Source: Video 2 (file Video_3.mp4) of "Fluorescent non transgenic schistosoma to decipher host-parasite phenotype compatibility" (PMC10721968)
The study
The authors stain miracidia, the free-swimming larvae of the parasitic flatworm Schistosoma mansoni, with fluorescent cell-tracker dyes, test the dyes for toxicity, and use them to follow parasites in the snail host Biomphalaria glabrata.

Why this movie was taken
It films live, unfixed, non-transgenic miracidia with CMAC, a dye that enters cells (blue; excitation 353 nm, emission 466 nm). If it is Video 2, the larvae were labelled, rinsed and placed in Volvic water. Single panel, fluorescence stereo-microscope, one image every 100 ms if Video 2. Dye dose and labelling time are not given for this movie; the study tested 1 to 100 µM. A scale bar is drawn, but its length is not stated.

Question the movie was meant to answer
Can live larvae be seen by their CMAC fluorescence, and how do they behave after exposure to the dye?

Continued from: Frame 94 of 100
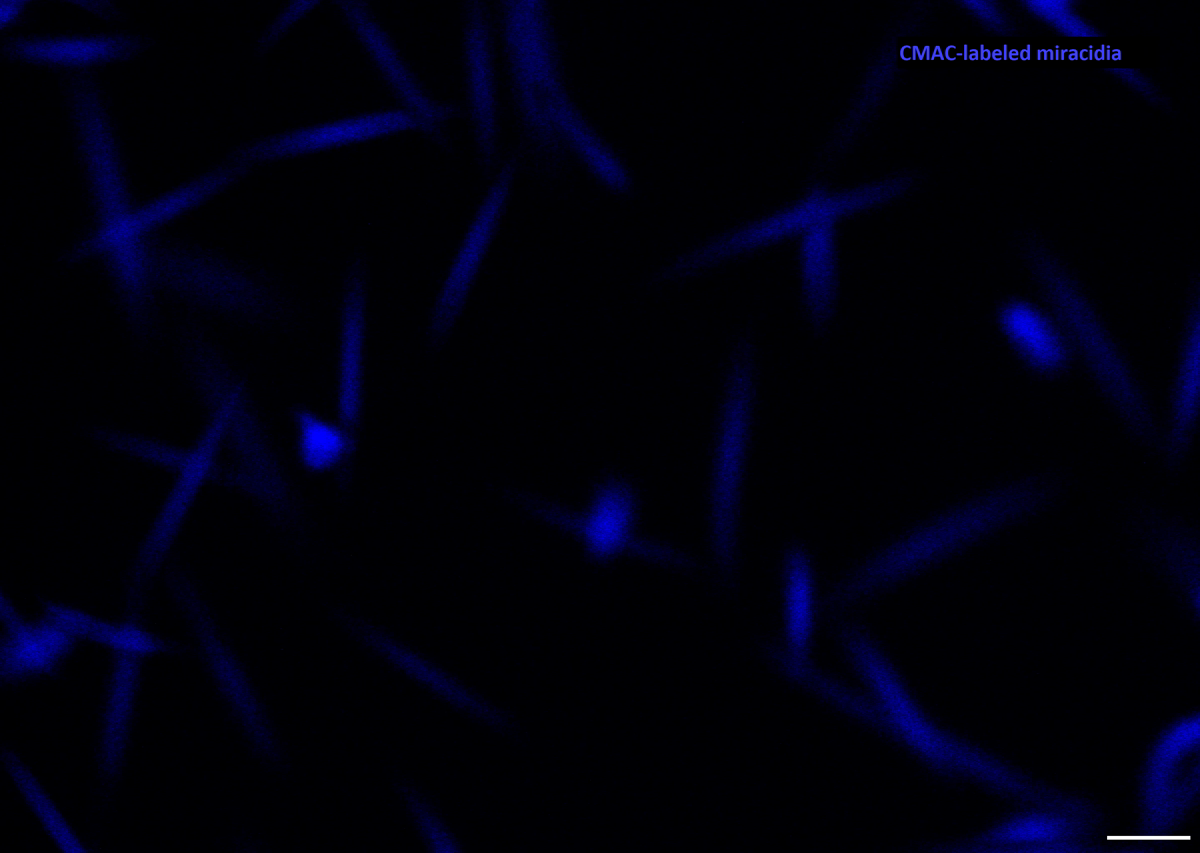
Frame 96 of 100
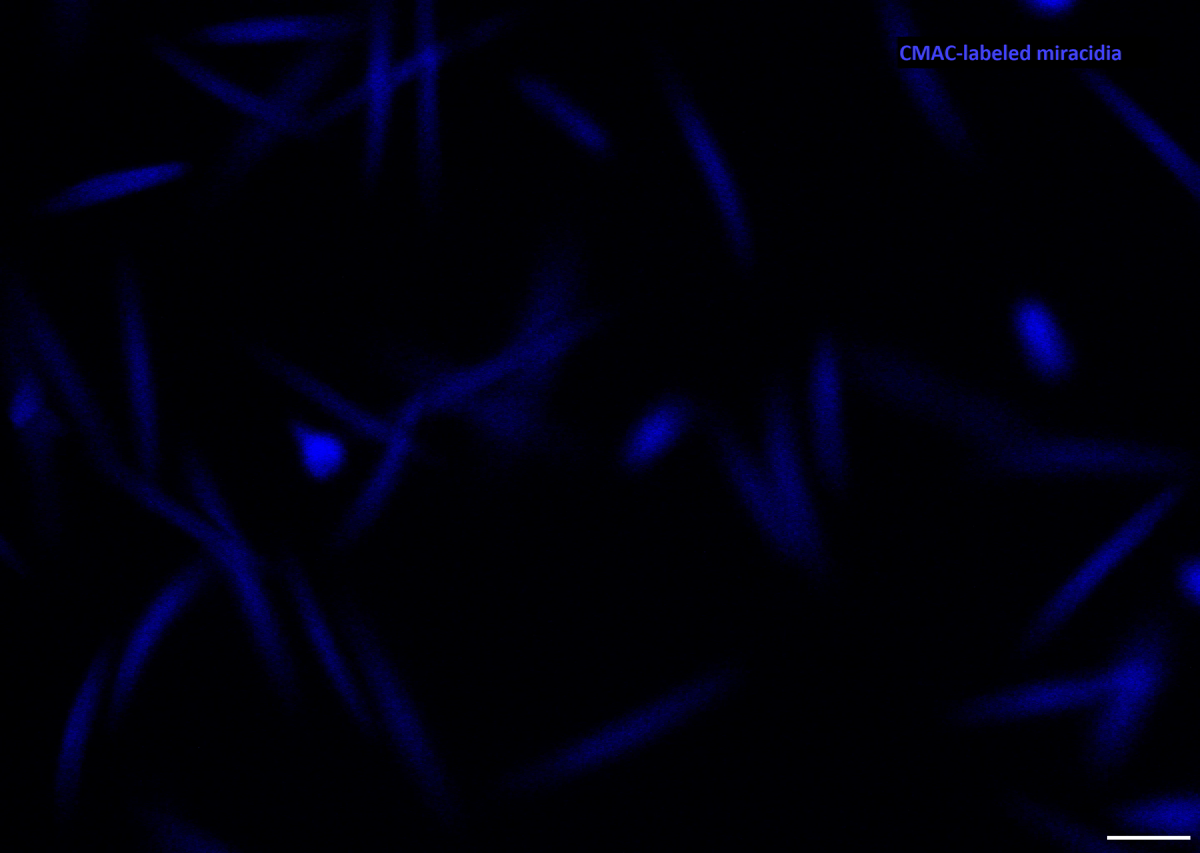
The CMAC-loaded miracidia can steer steadily without braking. The mid-field larva climbs at about 0.7 body lengths per frame while its course bends by roughly 25–30°, and its long axis swings round with its heading. Steady ciliary drive plus a slight muscular bend, or stronger beating on one flank, could produce this. It had swung the other way a few frames earlier, so this is probably part of a weaving, helical course. Because it keeps its pace after the overlap with another swimmer, any contact did not visibly disrupt it.

A larva descending right of centre runs nearly straight as its streak lengthens and dims. Its advance from frame to frame does not clearly increase, so a rise in ciliary drive is only possible.

The left-hand larva keeps its tail drawn to a short point and creeps only about a quarter of a body width, broad end first. The pivoting larva turns about 15° further in its usual direction and stays oval, so its slow rotation continues.

The V-shapes to the right of centre and at lower right each trace to two larvae distinguishable one frame earlier, which favours crossing over sharp turns. The arched larva cannot be followed through the crowding there.

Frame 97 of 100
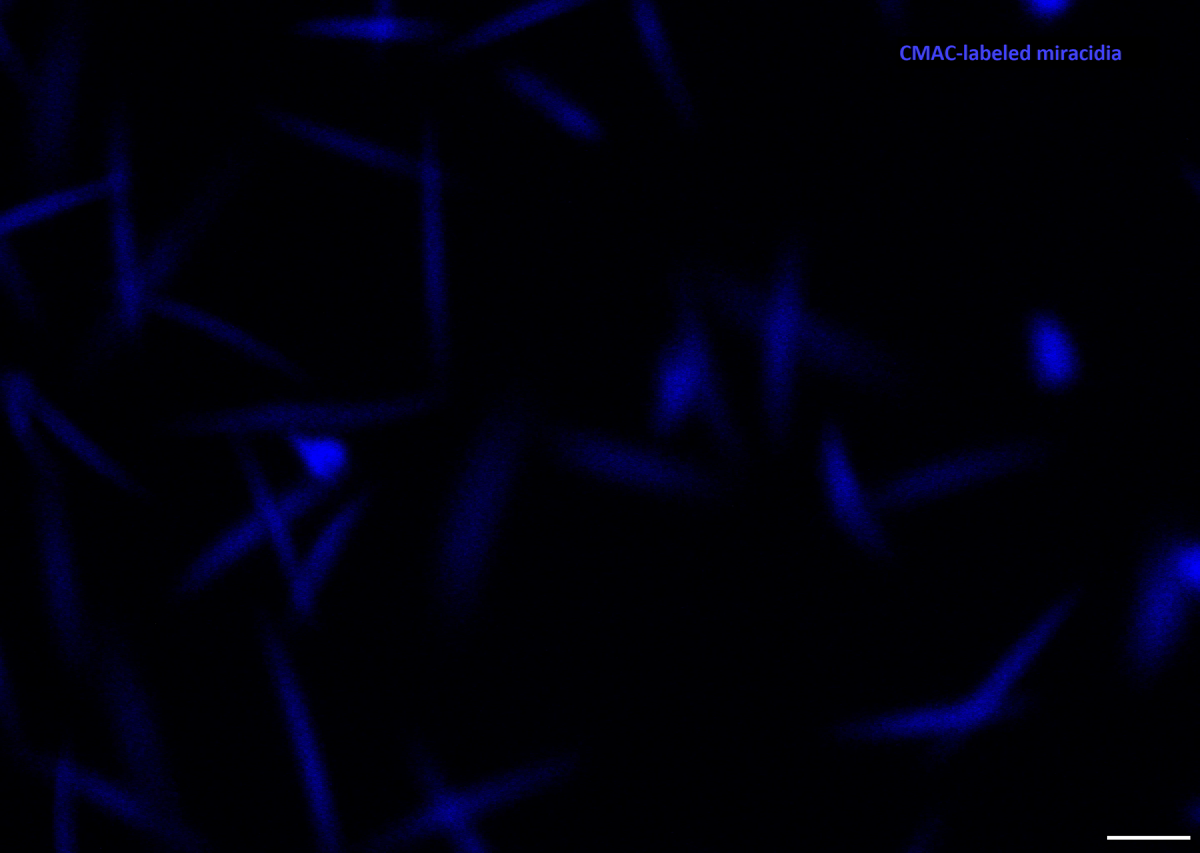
Steering costs these CMAC-loaded miracidia little speed in two clear tracks. The larva descending right of centre, nearly straight before, bends by roughly 30° within this exposure. Its streak shortens only slightly and brightens, so it probably eases ciliary drive a little as a muscular bend or uneven beating turns it. The mid-field climber keeps roughly 0.7 body lengths per frame and swings back toward upright by about 20°, the return stroke of its weave, even as another swimmer overlaps it, again with no visible disruption.

The pivoting larva turns about 10° more in the same direction, shortens slightly and shifts about a third of a body length. It has now completed about one full turn since it first lengthened from its long round posture, and lies less than a body length from where it began, so it has been circling slowly in a tight loop. Persistently uneven ciliary drive or a held body bend could cause this. The left-hand larva barely moves and keeps its short tail, a brief pause in its reshaping.

The bent streak at lower right lines up with two larvae that approached separately, so it is probably a crossing. A broad swimmer climbs past the rounded larva at the right edge. They overlap, but neither contact nor attachment can be established.

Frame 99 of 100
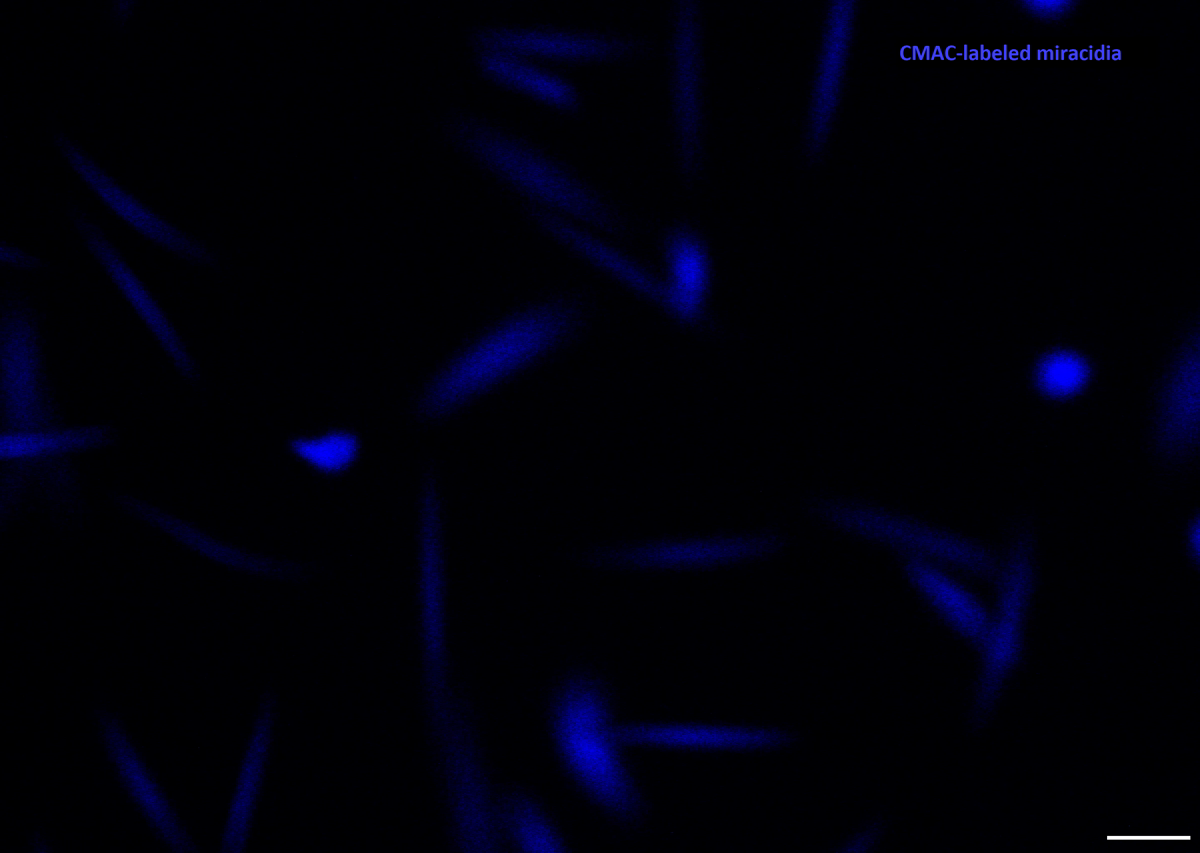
The pivoting CMAC-loaded miracidium rounds up a fourth time, if tracking holds, so this is a repeated posture rather than a terminal collapse. It passes from oval to a bright, nearly round disc over two frames. One end moves inward much more than the other, and its centre shifts by about a third of a body length; body-wall contraction or an end-on tilt still fits.

The left-hand larva first holds still, then swings its tail by roughly 30° and re-extends it, ending its pause.

The mid-field climber keeps roughly 0.7 body lengths per frame as it turns nearly upright. The descending larva right of centre instead finishes its bend, then slows as its streak shortens, so turning and ciliary drive remain loosely coupled.

At the right edge, the broad swimmer separates from the rounded larva, excluding lasting attachment. The arms of the lower-right bend also part, supporting a crossing.

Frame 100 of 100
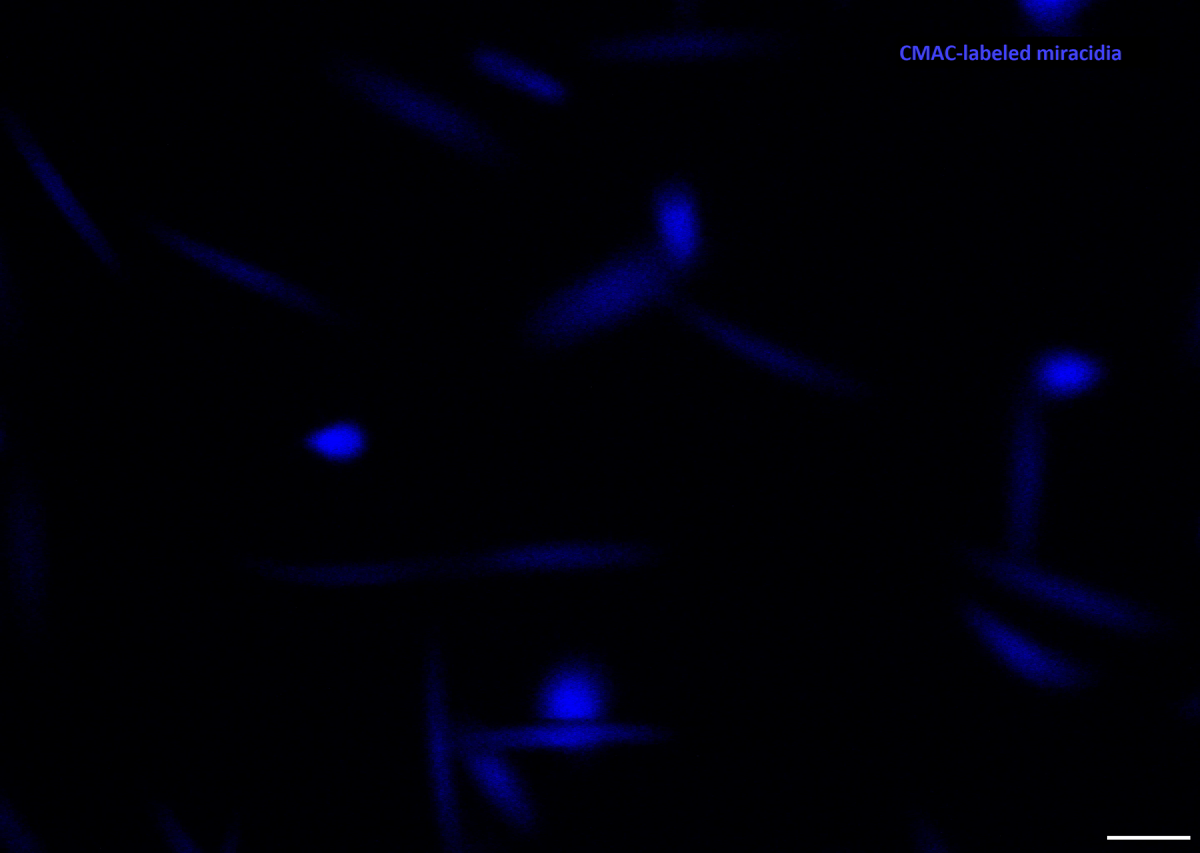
The CMAC-loaded miracidia stay motile to the last frame. The pivoting larva's fourth rounding begins to reverse after one exposure: its disc becomes a horizontal oval almost in place, fitting relaxation or a tilt back rather than collapse. The left-hand larva draws its tail to a short point and creeps slightly forward, broad end first.

In the lower middle, a broad, curved swimmer, if tracked correctly, becomes nearly round and brighter while still advancing. Its cilia may have slowed, or it may be turning into depth. Its straight-cut lower edge is probably an image artefact, so its overlap with a passing swimmer does not establish contact.

The mid-field climber keeps about 0.7 body lengths per frame, leaning just past upright as its weave continues. At lower right, three larvae separate, confirming that they crossed.

Live larvae are therefore visible by CMAC and can swim, steer and change posture over about 10 s. Without unstained controls, normal speed and infectivity remain untested.

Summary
CMAC, retained in cells probably by reacting with thiols such as glutathione, made whole larvae fluoresce. Miracidia are known to swim with ciliated epidermal plates and to bend with circular and longitudinal body-wall muscles (PMC3040701, PMC11349301); neither is resolved here. Times assume 100 ms per frame.

Most larvae swam throughout, many fast enough to smear into streaks two to three body lengths long. They headed in many directions, changed speed independently and passed without lasting aggregation, which argues against a shared current. Some turned with slowing (frame 74, 7.3 s). Several intermediate swimmers instead wove from side to side about every 0.6 s at a steady pace (frames 41–50, 75–83 and 89–100), probably on helical paths.

A few stayed slow but active. One on the right side rounded up four times and recovered (by frames 31, 69, 94 and 100; 3.0, 6.8, 9.3 and 9.9 s), and between frames 31 and 97 turned once through about 360° on a loop little more than two body lengths across. Another came in from the left edge, slipped partly out and crept back, becoming pear-shaped (frame 54, 5.3 s), spherical (frame 69, 6.8 s) and tailed again, usually broad end first. A third, long and slender, crept from the lower middle to the top with little change in length (about frames 55–100).

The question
The movie answers partly. It clearly shows that live larvae can be seen by CMAC: bodies stand out from dark water from frame 2 to frame 100, and even fast swimmers remain detectable as dimmer streaks. It also shows that labelled larvae swim, steer and change shape (frames 54, 69, 74, 94 and 100).

It does not show that their behaviour is normal. There are no unstained larvae, no stated dose or labelling time, no stated length for the scale bar to compare speeds with the 2.2–2.4 mm/s of freshly hatched larvae (PMC3040701), and only about 10 s of recording. The slow larvae could be exploring, weak, naturally variable or affected by dye. The companion CMFDA movie also contains slow, round and tailed larvae, so these are not peculiar to CMAC, but that movie is stained too. Delayed toxicity, infectivity and signal inside the snail are untested.

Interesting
1. The left-hand larva creeps while its tail shortens and re-extends (frames 54–100), covering roughly one body length per second. It may be crawling by muscle with little ciliary drive, perhaps because of surface contact, injury or early transformation; miracidia exposed to a snail peptide, or transforming in culture, also extend, contract and rotate on the spot (PMC6358113). I am fairly sure of the shape changes, unsure of the cause. High-speed imaging of cilia, muscle inhibitors, and follow-up beside unstained larvae would test this.

2. The right-side larva rounds and recovers repeatedly while circling. When round it is about a third shorter and a third wider than when oval, with the same total fluorescence, which favours contraction over a rigid end-on tilt; depth blur leaves some doubt. Its one-way turning suggests uneven ciliary drive or a held bend. Simultaneous top and side views with cilia imaging would separate these.

3. Weaving costs little speed: the mid-field climber swings its heading by 20–30° at about 0.7 body lengths per frame (frames 89–100), while other larvae slow as they turn. Much apparent steering may be the projection of a helical path rather than a decision to turn. Confidence is moderate, since depth and crossings confuse tracks. Short-exposure three-dimensional tracking, in stained and unstained larvae, would test this.

